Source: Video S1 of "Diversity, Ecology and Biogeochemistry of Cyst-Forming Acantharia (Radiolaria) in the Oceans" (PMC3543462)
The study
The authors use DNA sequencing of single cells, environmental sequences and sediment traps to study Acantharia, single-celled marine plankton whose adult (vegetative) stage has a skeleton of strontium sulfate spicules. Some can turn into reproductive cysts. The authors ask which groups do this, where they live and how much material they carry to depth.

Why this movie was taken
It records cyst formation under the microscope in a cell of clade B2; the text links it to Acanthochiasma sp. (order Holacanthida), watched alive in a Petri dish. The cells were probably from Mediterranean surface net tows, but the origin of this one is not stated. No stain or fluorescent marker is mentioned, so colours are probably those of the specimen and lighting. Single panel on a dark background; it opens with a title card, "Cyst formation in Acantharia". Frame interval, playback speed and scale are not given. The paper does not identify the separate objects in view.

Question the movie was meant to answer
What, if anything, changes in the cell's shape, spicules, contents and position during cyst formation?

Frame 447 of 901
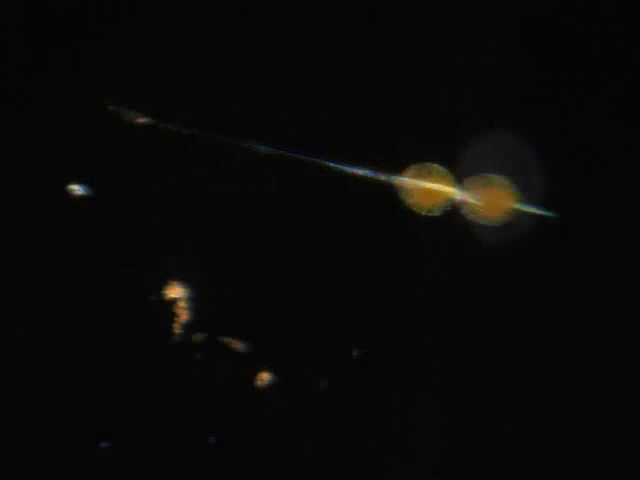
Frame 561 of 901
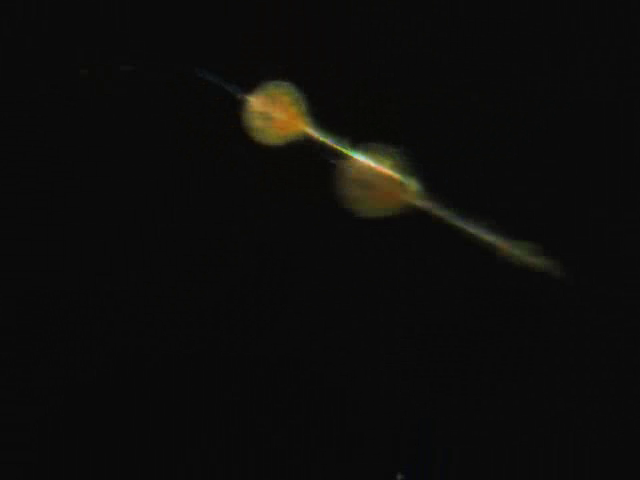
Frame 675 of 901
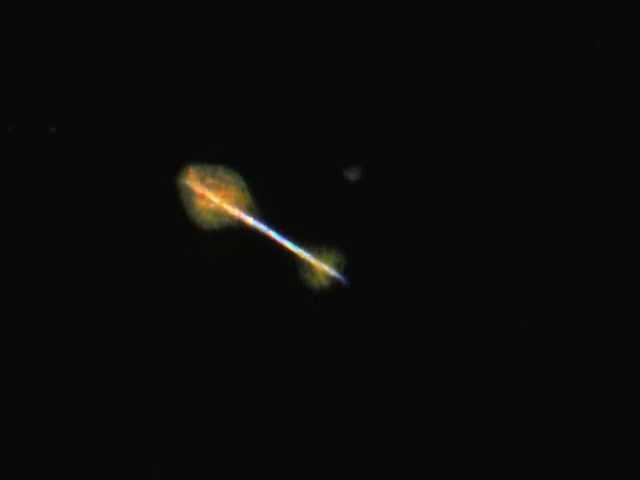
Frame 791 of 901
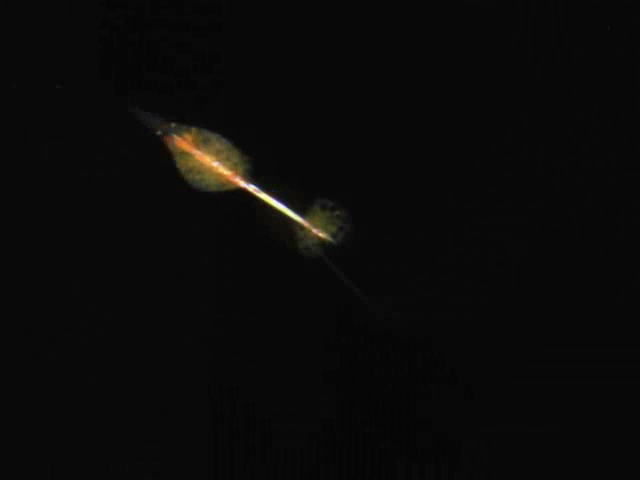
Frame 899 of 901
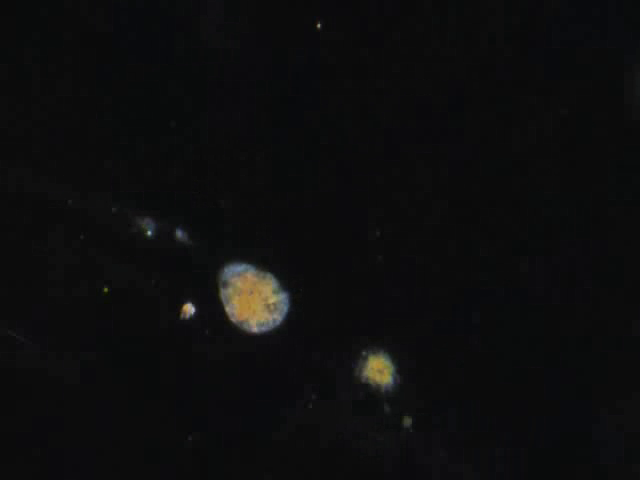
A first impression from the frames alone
The skeleton may split into two sets of rods that leave by opposite poles. My notes describe mainly one-way shedding through the bead, but the frames suggest two exits. Seen: at 796-822 a thick spike leaves the rear pole while a thinner shaft leaves through the bead. The exposed span is clearly longer than the earlier sheaf. By 873 a small fan of rods lies on the rear side and another group lies beyond the bead. Residue also sits beyond both poles: the wisp at 770-791 and specks at 873-899 at the rear, the bead at the other end. Established: holacanthid spicules cross the centre without fusing, so they can slide independently. Inference: the cell unlocks the sheaf and drives some rods backward and others forward, instead of expelling one bundle. That would require grip on individual rods. Caution: frame 873 overlaps two shots, which could duplicate rods and makes my count of at least eight unsafe, and the release itself is hidden by a dissolve.

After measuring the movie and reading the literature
Spines slide apart, probably not two-way shedding
In one filmed plankton cell turning into a cyst, the bundled mineral spines slid past one another until they stuck out of both ends, but all loose spines first visible lay on one side, and a fan seen later on the other side was probably carried there.

The test that would settle this cannot be run: the moment when the rear-protruding rods are released, between frames 839 and about 845, is hidden by a dissolve, and there is one cell in one edited movie.

An acantharian of the Acanthochiasma type gathers its strontium sulfate spines into a sheaf and sheds them while turning into a cyst. The first reader suggested that the sheaf splits, some rods leaving by the rear and others past a bead of cytoplasm at the front.

The protrusion is real. At 785 the sheaf is about 200 px long (219 by an automatic measure that includes a wisp), near the 177 px of a lone rod. At 809 it spans 321 px with body size unchanged. No single rod spans that, so rods have slid along one another. At 829-839 one bundle already lies beyond the bead while other rods still cross the body, so release takes at least two steps.

Two exits are not borne out. The rear-side fan is real, with five of eight resolved lines in near-clean frame 879. But in two of two earlier post-release shots (855, 869) the same detector finds no rod in the visible rear half, and the later fan area is dark at 869. Bead-side rod signal, scaled to a nearby grain, is 8.7 and 9.2 in those shots and drops to 2.8 at 879 as 4.3 appears on the rear side. Rods move again at 891 and nearly vanish by 897, while grain and bead stay nearly in place. Loose rods were probably carried by water or handling; that movement is inferred, not filmed.

Several results weaken this. The rear axis is in view only to 118 and 181 px; a bundle as far behind as the forward one lay ahead would be missed. The total signal falls by 23%. Resolved lines number five at 869 and eight at 879, so the estimate of 8-11 rods at 869 rests on brightness, since peak counting failed. I give 75% to bead-side release followed by drift, and about 12-15% to true rear exit. Active grip is untested: both-pole protrusion also occurs at 465-545 as the body shifts along its sheaf, and crawling or dying could cause sliding.

The paper, the nearest one opened, says cells expelled all spicules but one, links encystment to a loosened central junction, and pictures a spike opposite the club of a B2 cyst. What remains is a modest detail seen in one cell: rods slide apart and are released stepwise.

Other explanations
1. Two-way discharge: the rear set leaves by the rear pole, lies out of view, and is the later fan. For: thick rear spike; 5 rear-side lines at 879; cropped far rear; imperfect signal conservation. Against: 0 rods in the visible rear at 855 and 869; bead-side signal at 869 already amounts to about 8-11 units, near the 10 diametral spicules of a holacanthid (established knowledge, not sourced here); bead-side signal falls as the fan appears; the fan lies off the rear axis. About 15%.
2. Fan is a dissolve copy. Against: present in near-clean 879 with a different layout from 869. Under 3%.
3. Mixed or other histories, including rods from outside the scene: about 7%.
Separate question, the cause of the sliding: active drive by the cell, or a by-product of crawling, handling or dying. Both-pole protrusion also occurs at 465-545 as the body shifts along the sheaf, cells crawl rapidly and most died. Against a purely rigid shift: it cannot lengthen the span. Not separable; about 50:50.
Rod breakage could inflate counts (projected lengths 114-129 px against 176), though tilt explains this too; about 10%.

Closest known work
PMC3543462 (opened; source and nearest): same event, spicules expelled during encystment of Acanthochiasma, plus a picture of a spike opposite the club. Left as new: rods slide apart axially to about 1.75 rod lengths and at least one batch is released first, in one cell. PMC11629782 (passages): cites Acantharia absorbing spicules while encysting; no shedding mechanics. PMC6120437 (passages): symbionts, swarmers, asexual reproduction in a clade B group; nothing on spicule release in those passages. PMC8857179 (searched inside): spine structure of an arthracanthid; no passage on shedding or sliding. Older books and non-open papers on acantharian cysts could not be searched.

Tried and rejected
Dissolve copy as origin of the fan: rejected by near-clean 879. Zoom as cause of the longer span: rejected by stable body area. Direct rod counts by peaks across bundles failed: only 1-3 peaks resolved, so rod numbers rest on brightness, which varies with angle, focus and overlap. Signal conservation: bead-side 855 and 869 agree after normalising to the grain, but 879 falls short by about 23%; normalising to the bead instead gives 3.1, 2.7, 2.1. Whole-movie span series not used before 465 because the strand carries debris. Following the rear spike to its exit: impossible, the next shot has replaced it. Literature searches gave no account of release direction.

